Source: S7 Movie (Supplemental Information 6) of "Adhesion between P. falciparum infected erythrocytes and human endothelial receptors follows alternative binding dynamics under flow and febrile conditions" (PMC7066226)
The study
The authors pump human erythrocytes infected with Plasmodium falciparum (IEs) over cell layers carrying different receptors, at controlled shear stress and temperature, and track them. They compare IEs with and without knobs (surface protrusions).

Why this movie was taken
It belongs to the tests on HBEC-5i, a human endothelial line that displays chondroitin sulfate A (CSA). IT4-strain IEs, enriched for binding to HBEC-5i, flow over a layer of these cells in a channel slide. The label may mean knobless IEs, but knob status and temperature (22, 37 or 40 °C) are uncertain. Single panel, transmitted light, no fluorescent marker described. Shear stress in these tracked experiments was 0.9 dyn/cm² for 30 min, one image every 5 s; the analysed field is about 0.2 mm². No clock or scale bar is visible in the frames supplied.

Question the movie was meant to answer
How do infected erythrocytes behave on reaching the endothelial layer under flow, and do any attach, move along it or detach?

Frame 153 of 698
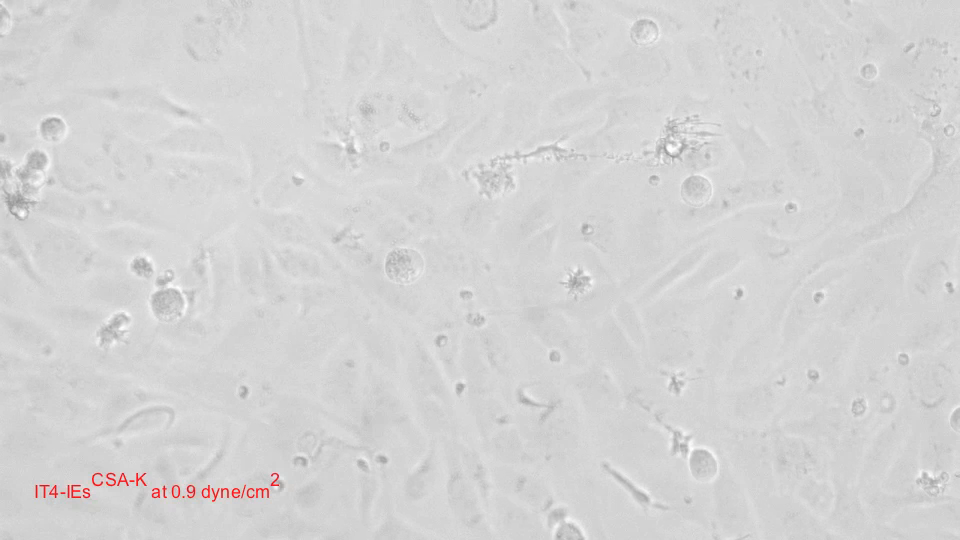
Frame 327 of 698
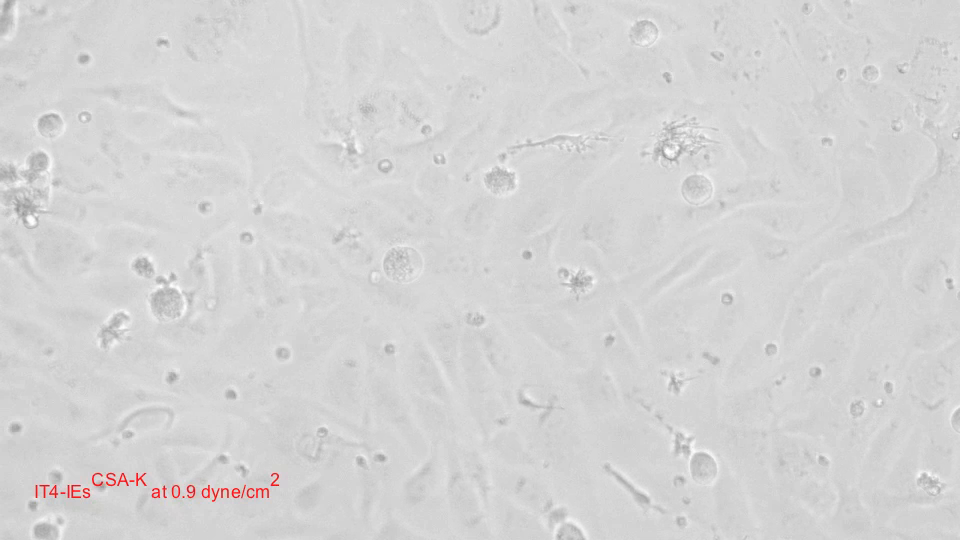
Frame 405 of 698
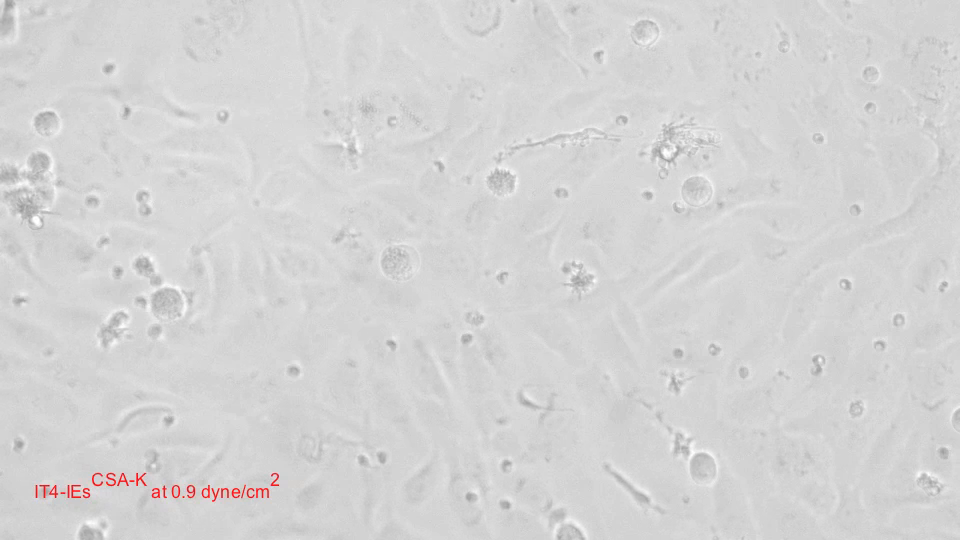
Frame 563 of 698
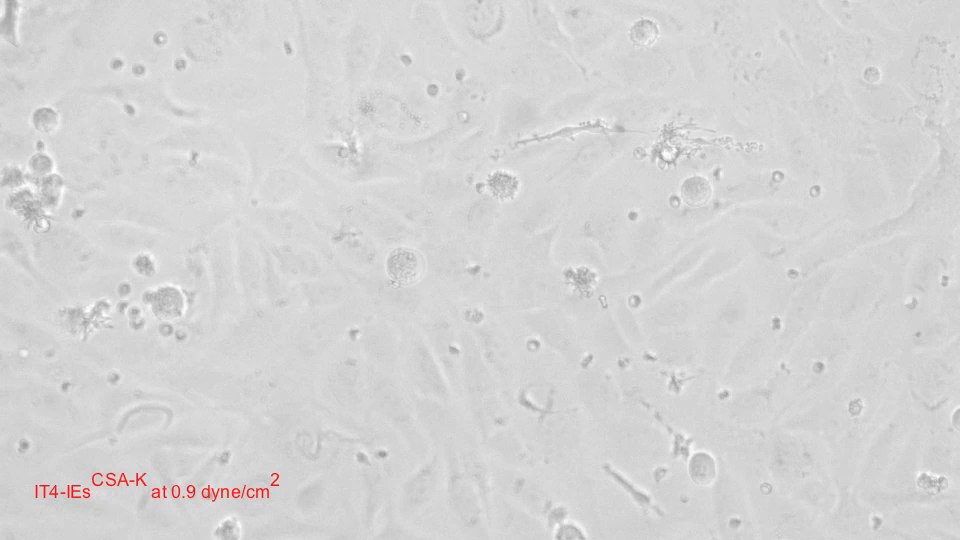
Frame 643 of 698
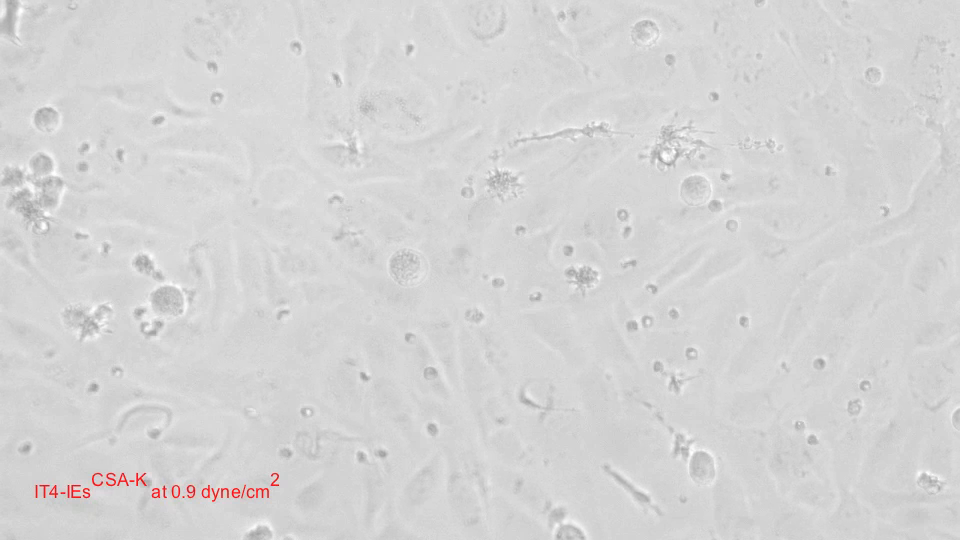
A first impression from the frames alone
A rounded endothelial cell creeps sideways and slightly upstream, against the drag. Seen: this smooth sphere changes place relative to the large rounded cell that traps IEs, which stays fixed. By the end it has moved about half its diameter across the flow and about a third of its diameter upstream. The shift is gradual, mostly from around frame 259 onward. The kymograph near the upstream edge also shows a faint endothelial edge drifting in the same transverse direction, and the clump material shifts that way at about 280-320. A dark spread process nearby thins and changes shape. Inference: drag cannot move a cell upstream, so something living probably pulls it, such as a migrating or contracting spread cell under it or shortening retraction fibres. The earlier note that spread cells stay in place may not hold here.

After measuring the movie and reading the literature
One rounded cell creeps sideways and slightly upstream
One round cell on a layer of human endothelial cells shifted about half its width sideways and a third of its width upstream during the flow test; this fits ordinary slow movement of living cells, but what moved it was not shown.

What cannot be told comes first: this is one cell in one unlabelled movie without a no-flow control, so what moved it is untested, and the one test of close coupling to its neighbour came out negative.

The movement itself is real. Infected erythrocytes flow left to right over HBEC-5i endothelium. A smooth round cell above a clump near the upstream edge ends 9.4 px upstream and 13.4 px across the flow, 0.36 and 0.51 of its diameter, with scatter near 0.1 px. The field drifts by about half a pixel at most. The large trapping cell stays within 1 px and the clump's dark cell moves the opposite way, so stage drift, regional distortion and focus are unlikely. The path is uneven: about 4 px the other way first, a reversal near frames 150-190, then jerky drift. It is 1 of 7 reliably tracked rounded cells to end more than 3 px upstream.

What moves it? Steady drag acts downstream and no in-plane rolling is seen, which favours a living force, though local recirculation was not measured. Cytoplasm of a spread cell to the lower right moves the same way, by about 8-11 px. Raw time courses correlate at 0.93, which only 23 of 983 other patches match, but the correlation disappears after detrending (-0.19, 0.06) and in single steps (0.11, 0.02). The early excursion is not shared, and of 33 moving patches within 90 px 14 are aligned and 10 opposed. Attachment to that cell is therefore plausible (about 0.45), rigid carriage is not supported, and movement by the rounded cell itself remains open (about 0.25). A visible strand lies on the wrong side to pull and by eye does not shorten.

Upstream is probably chance: of 1006 patches 20.8% move over 3 px upstream and 17.7% downstream, mean 0.01 px, 95% interval -0.75 to 0.80. Scaling by an assumed 7 um erythrocyte (11.5 px) and the nominal 30 min, speed is roughly 0.3 um/min, an inference. Brain endothelial layers in PMC5543552 average 0.1-0.2 um/min.

The other HBEC-5i movie is mobile but has no comparable case, 0 of 1. The paper does not report such movement; its scheme calls the monolayer a still background. Upstream endothelial migration is known elsewhere. I conclude: a real, small, ordinary movement of one cell, cause unproven. Its use is a caution that the assumed still background is not quite still in this movie.

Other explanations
(1) Own movement of the rounded cell by short processes or partial respreading: about 0.25; fits its independent path; no processes resolved. (2) Pull by an unseen fibre or another cell on the upstream side: about 0.1; nothing seen there. The visible strand below the sphere lies opposite to the motion and by eye does not shorten (its length was not measured), which counts against it as the puller. (3) Passive causes other than image artefact, such as local recirculation near the clump or swaying on a stalk: about 0.12; local flow was not measured. Passing erythrocytes on its upstream side (frames 451-497, 697) should push it downstream. (4) Flow-directed upstream migration: about 0.05; no bias in the field, one cell only. (5) Stage drift, distortion or focus: about 0.03.

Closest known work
Nearest opened: PMC5543552, confluent iPSC-derived brain endothelial cells with average speed about 0.2 falling to 0.1 um/min, static and at 4 and 12 dyn/cm2. Same: slow movement inside a brain endothelial layer under flow. Differs: higher shear, 40 h, no rounded cell. PMC13731646 (opened): endothelial layers migrate collectively against flow in shear gradients; here one cell and no field bias. PMC4798962 (opened): migration against flow above a shear threshold and balanced, less directional movement below it. PMC5299216 (abstract only): surface bead carried by fibroblast actin. PMC10165398 (abstract only): cell rounding with retraction fibres. Left as new: one rounded cell displaced slightly upstream in an erythrocyte flow assay, a small instance of known motility.

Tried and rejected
Drift, local distortion, focus and in-plane rolling as causes. Layer-wide upstream bias: none. Close coupling with the neighbouring cytoplasm: raw r 0.93 but detrended -0.19 and 0.06, steps 0.11 and 0.02, five-step changes -0.17 and 0.21, so the raw value is not used as proof. Short-term wobble also correlates with distant cells (y 0.34-0.47 with five others), a sign of common shake. Ring neighbourhoods around rounded cells as a general carriage test: no consistent match. Rounded cell at 403,268 not used, jumping track. Brightened view saturated.

